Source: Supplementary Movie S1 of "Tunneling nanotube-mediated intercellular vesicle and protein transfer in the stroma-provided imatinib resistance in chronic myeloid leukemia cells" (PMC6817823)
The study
The authors culture human bone marrow stromal cells (HS-5 line) and chronic myeloid leukemia cells (K562 line), alone or together, and use light and electron microscopy, flow cytometry and proteomics to study contacts and exchange of material between cells. One interest is tunneling nanotubes: long, thin membranous structures that connect distant cells.

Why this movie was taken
It is part of the basic description of living stromal cells cultured without leukemic cells; no drug treatment is mentioned. It is a single-panel fluorescence time-lapse of 10 frames. Red is wheat germ agglutinin coupled to Alexa Fluor 647, used to label cell membranes; there is no second colour. Live imaging was done on a Leica SP8 microscope with a 63x or 100x objective. A white scale bar is drawn, but its length is not stated for this movie. No clock is printed, and the frame interval is not known. The supplied caption gives only the movie number; the content is inferred from the main text and the matching figure legend.

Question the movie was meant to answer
Do membrane connections between stromal cells change over time and, if so, how?

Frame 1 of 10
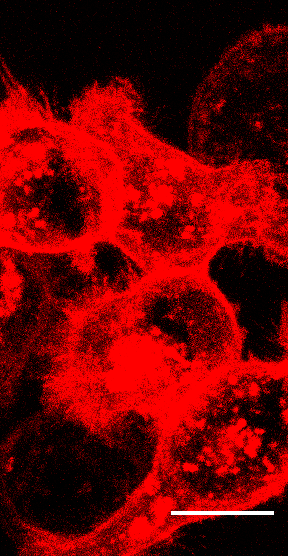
These are HS-5 bone marrow stromal cells, adherent support cells that in marrow hold and signal to blood-forming cells, and here they touch only one another. Wheat germ agglutinin binds sialic acid and N-acetylglucosamine on surface glycoproteins, so it outlines the plasma membrane. Living cells also internalise it, which probably explains the labelled vesicles crowding several cells as endosomes or lysosomes, and the dense mass beside the dark, probably nuclear, region of the central cell as a perinuclear endosomal or Golgi-area pool. Two rounded cells carry much less label, either because they took up less or because the focal plane cuts them differently.

The cells are closely packed, and their apposed membranes merge into broad bright borders, where saturated signal hides whether they are joined or simply pressed together. Small gaps remain between them. A thin membrane strand lies along the edge of the gap above the central cell, and fine projections, filopodia or retraction fibres, extend from the free margin of the upper cells. No long, isolated nanotube is evident yet.

In other cells, nanotubes are actin-based and arise when protrusions reach a neighbour or when touching cells part. The movie will test whether these contacts persist, stretch or break.

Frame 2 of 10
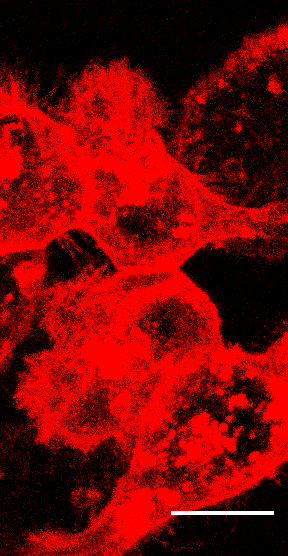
The stromal cells are remodelling their edges while staying attached, so the contacts are being reshaped rather than lost. The middle upper cell has narrowed on its right from a broad sheet into a tapered process as the gap beneath it opened, which fits partial retraction with adhesion held at the far end. In the small gap above the central cell, several fine strands now span the space. They could be drawn out as the facing membranes part, or be filopodia reaching across; one interval cannot separate these, and nothing shows whether they are open-ended.

The central cell has spread a ragged-edged lamella toward and apparently over the poorly labelled cell below, probably driven by actin polymerisation, though a focus shift could contribute. In the lower right cell, labelled vesicles have gathered into a tighter cluster, consistent with endosomes moving along microtubules toward the cell centre.

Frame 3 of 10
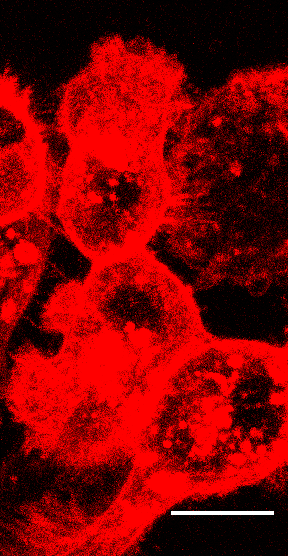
The stromal cells are exchanging territory: the upper middle cell withdraws from one side as its weakly labelled neighbour spreads into the space. The tapered process seen last time is gone, so its far-end adhesion was only temporary. In its place the cell has a rounded flank with short spikes pointing over or against the neighbour, most likely retraction fibres left by actomyosin pulling, although new filopodia would look similar. The same cell has pushed a broad, ruffled lamella toward open space, suggesting it has repolarised.

It has also begun to part from the cell on its left. Their shared broad border has split into two bright margins with a narrow cleft between them, still bridged along much of its length by dim membrane, and only a thread or two shows at the cleft's lower end. The cells are therefore peeling apart in patches, an early step from which threads could be drawn out, but few separate threads exist here yet. In the older gap above the central cell, the distinct strands have mostly disappeared, so those links are short-lived or left focus. The junction with the central cell persists, now as a narrow waist.

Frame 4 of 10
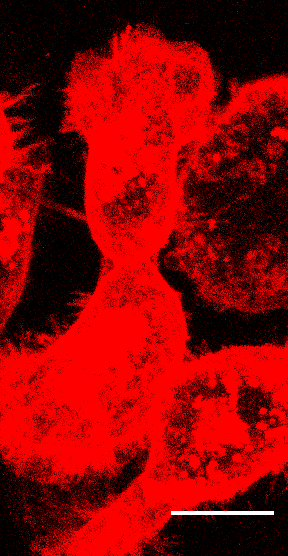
The left cell and the upper middle cell have pulled apart, and their contact is now reduced to a single thin, straight membrane bridge. It spans the widened gap where the two cells were still close one frame ago, so it was most likely drawn out of the last adhesion as they separated, rather than grown across open space. Its straightness suggests tension. This is the first good nanotube candidate, though neither an actin core nor a continuous lumen is shown. The other threads between these cells no longer span the gap; the left cell now bears a fringe of free-ended spikes, probably retraction fibres and detached threads.

The upper cell has lengthened and widened its ruffled lamella away from its waist-like junction with the central cell, which still holds. The central cell has filled the notch in its left margin, leaving a spiky edge. In the lower right cell, vesicles have compacted further toward the centre.

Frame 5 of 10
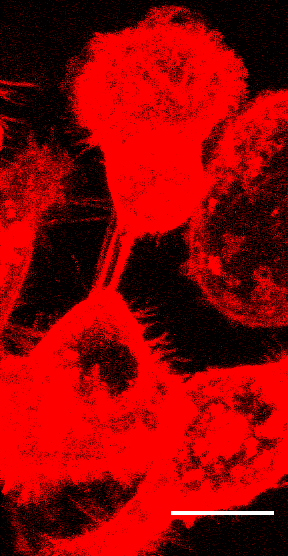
The upper and central cells are pulling apart, and their broad waist has thinned into a few parallel, straight membrane strands. The strands span a gap that was filled by joined or closely pressed membrane one frame ago, so they were most likely drawn out of that contact rather than grown across open space. The upper cell's rear has withdrawn in line with its lamella, suggesting that crawling and actomyosin contraction supply the pull. The strands differ in thickness: the widest may be a cytoplasmic process, while the finer ones resemble nanotubes, but open continuity remains unproven.

The central cell has pulled in its right flank, leaving a comb of free-ended spikes in the space it vacated, good evidence for retraction fibres. Toward the left cell, the single bridge has given way to at least two fainter threads. It may have split, or other threads may have formed or entered focus, so this link is being remodelled rather than simply lost.

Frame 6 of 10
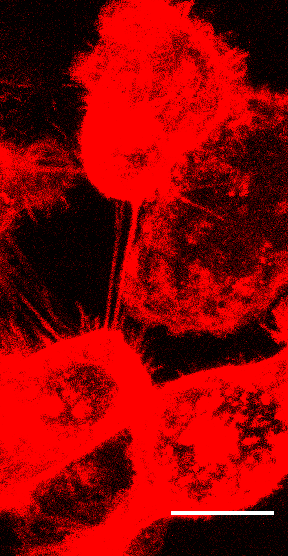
The upper and central cells have moved farther apart, and the strands joining them have stretched to about twice their length without all breaking. They are now long, straight and nearly parallel, and the widest has thinned, especially toward the central cell. This strengthens the case for nanotube-like links drawn from an old contact. Lengthening probably draws membrane from both cell surfaces, while straightness fits tension; an actin core or open lumen remains unshown.

The weakly labelled neighbour has spread into the gap up to the strands, so its edge may overlap or touch them and make the right-hand one look thicker. The central cell's comb has largely gone, consistent with retraction fibres being resorbed or covered by this neighbour.

The left cell's lower flank has withdrawn, and long, faint threads now run from its side toward the central cell, suggesting the same drawing-out elsewhere. Its upper margin has extended a fringe to the upper cell, so contact there is being renewed as other contacts thin.

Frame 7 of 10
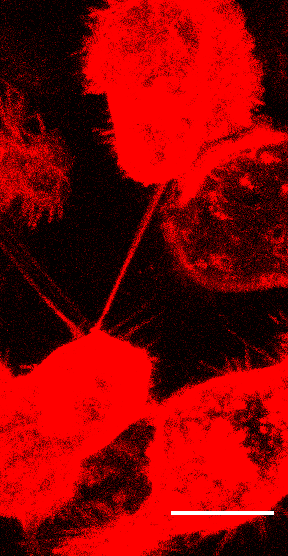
The several strands joining the upper and central cells have been reduced to one main link, which has lengthened by roughly a quarter as the cells moved farther apart. Its faint double outline near the upper cell suggests that neighbouring strands zipped together, as membrane tethers under tension can do, though some may simply have snapped or left focus. Its upper end has shifted along the cell's rear, so the attachment is probably mobile or was transferred to a surviving strand.

The weakly labelled neighbour has drawn back behind a smooth rim, leaving the link free along most of its length; this supports overlap as the cause of its earlier thick appearance.

Threads from the left also converge near the same peak on the central cell, consistent with sliding and merging under tension. The left cell's renewed contact with the upper cell was brief: its fringe has withdrawn. The central cell is also coming away from the lower right cell: their contact has shrunk to less than half its previous width as the weakly labelled cell between them is uncovered, so a second broad contact is giving way. Fine spikes now project from the central and lower right cells into the cleared space, either retraction fibres or new filopodia.

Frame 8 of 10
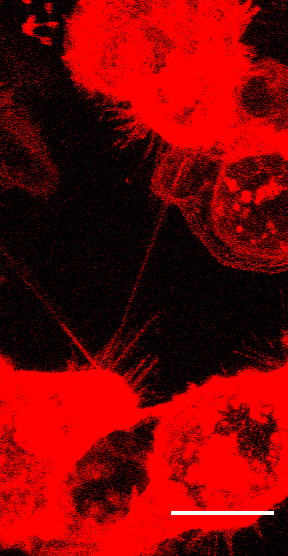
The link to the central cell has survived, but it now carries at most about a quarter of its earlier membrane label per unit length, although its free span is less than a tenth longer. So small a stretch cannot dilute the membrane that far, so the link has probably lost strands from its bundle. A focus shift may add to the effect, since the left thread dims too, though less. In kidney-derived cells, glycoproteins on nanotubes did not thin out as the tubes lengthened (PMC9551289), which also argues against simple stretching. Near the central cell the link splays into several roots beside free-ended spikes, consistent with a bundle coming apart or with fresh retraction fibres. The upper cell's receding rear also carries a new fringe of spikes.

A thin lamella, most likely the weakly labelled neighbour's but possibly a web left by the upper cell's rear, now fills the corner between them, and the link meets its pointed edge, suggesting that it pulls there. Short, roughly aligned strands within the lamella may be the link continuing to the upper cell; alternatively, the attachment has passed to the neighbour. Which cell holds this end is therefore uncertain.

Toward the left cell, the paired threads have become one, consistent with merging or loss of one, while that cell's spiky margin has smoothed and faded. The central cell's contact with the lower right cell has narrowed by about half again, to a short neck.

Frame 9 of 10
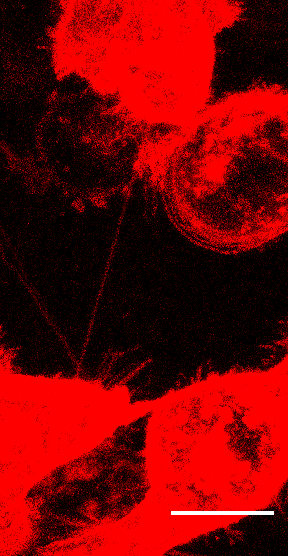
The link to the central cell has stayed intact through a further stretch of its visible span, by about a seventh and so slightly more than last time, while both of its ends have moved. Its label per unit length fell only slightly, about as much as the stretch alone would predict, so few strands were lost this time. Its splayed lower roots have resolved into one thin strand, which now meets the left cell's thread at a single point on the central cell, making a V. This fits tethers sliding along a fluid membrane and merging at the base under tension, though some roots may have detached; the nearby free-ended spikes remain separate from the link.

The weakly labelled neighbour has rounded up behind concentric membrane folds. The thin lamella in the corner has given way to a ragged, brighter edge wedged against the receding upper cell, and the link ends there. The strands once visible within the lamella are no longer distinct, so a handover to the neighbour is plausible but unproven.

Beneath the upper cell's withdrawn rear lies a faint, lumpy-edged sheet, possibly the left cell spreading in or membrane newly in focus. The left thread has lost more than half its label near its base, perhaps because it has thinned there or left focus.

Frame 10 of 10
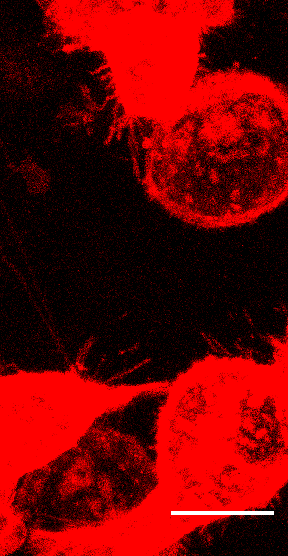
The long link between the upper and central cells is no longer visible, and it most likely broke after its repeated stretching. No slack strand remains in the gap, which fits rapid recoil into either cell. The left thread persists, perhaps double, with roughly 70% of its previous label, so general dimming does not explain the loss, although the link alone could have left the focal plane. A stouter spike near its former base could be a remnant. Links from the same spot thus have different lifetimes. In kidney-derived cells, nanotubes break more readily when the cells separate faster, and actin and cadherin adhesion set their strength (PMC9551289); neither is tested here.

The upper cell's rear has narrowed into a tapered tail flanked by a comb of retraction fibres, consistent with continued contraction. The faint sheet beneath it has shrunk to patches beside this tail, so it may have been part of the receding rear, but its owner remains uncertain. The weakly labelled neighbour is now rounder and smooth-rimmed, joined at its side by short strands.

The neck between the central and lower right cells, already narrow, has been drawn into a longer, tapered bridge as the gap beneath it opens. Across the movie, connections form from parting contacts, stretch, probably merge and disappear; whether they carry cargo remains untested.

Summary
HS-5 stromal cells begin joined by broad contacts while actin-driven spreading and, probably, actomyosin contraction move them apart. Thin membrane-covered strands are drawn out where contacts give way; whether they hold actin is not shown. Times are frame numbers, because the interval is unknown.

In frame 1 the cells are packed together, with few strands between them. By frame 3 the upper cell has extended a ruffled lamella and its junction with the central cell is a narrow waist. The left cell's contact thins to one bridge by frame 4. The waist becomes parallel strands in frame 5, which roughly double in length by frame 6 as the upper cell's rear withdraws. One main link remains in frame 7, about a quarter longer; it loses at least three quarters of its label per unit length by frame 8 with little stretch, meets the left thread in a V in frame 9, and is gone in frame 10. The faint left thread persists. Retracting margins repeatedly leave free-ended spikes. The central and lower right cells' contact narrows to a neck between frames 5 and 8 and is a longer, tapered bridge by frame 10.

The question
Yes, membrane connections between these stromal cells change over time. The movie answers this clearly for their shape, number and length. They arise as touching cells separate (frames 3 to 5), lengthen and straighten (5 to 6), fall in number, probably partly by merging (6 to 7), lose label, probably as strands drop out, and shift their attachments (7 to 9), and disappear (10). The longest link's visible span grows almost threefold from frame 5 to 9. Links have different lifetimes.

It answers how they change only partly. Drawing-out from parting contacts is well supported, whereas growth toward a distant cell was not clearly seen. Breakage is likely, since the left thread is still visible when the link is not, but loss of focus remains possible. Rates cannot be given, and membrane label alone shows neither actin, open continuity nor cargo transfer. The label may also not be neutral: in endothelial cells wheat germ agglutinin itself induced nanotubes (PMC5953990), so how often such links form in unlabelled stromal cells cannot be judged here.

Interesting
First, strands appear to zip together and slide to a shared base on the central cell (frames 6 to 9), which could be tethers reducing their membrane area under tension. Confidence is moderate, since selective loss would look similar, and the sharp fall in label between frames 7 and 8 suggests that strands are also lost. Faster volumetric imaging with an actin reporter, and tether pulling with optical tweezers, would test this.

Second, the long link's upper end may have passed from the upper cell to the weakly labelled neighbour (frames 8 to 9). If so, a link could change partners without new growth. Confidence is low, because the lamella overlaps the strand and its owner is uncertain. Labelling each cell's membrane differently, with electron microscopy of the same link, would show which cell holds it.

Third, that neighbour spreads (frames 3 to 6), then rounds up with a smooth rim (8 to 10). The rounding is clear, but its cause is not: mitotic entry, detachment, or stress from light or lectin crosslinking are possible. Its identity as a stromal cell rests on the culture description, since in the same study's co-culture movie the rounded, second-colour cells, presumably leukemic, also carry weak lectin label; its early spreading favours a stromal cell. A lineage marker, a chromatin reporter, a viability dye, and controls with less light or a non-lectin membrane label would separate these.

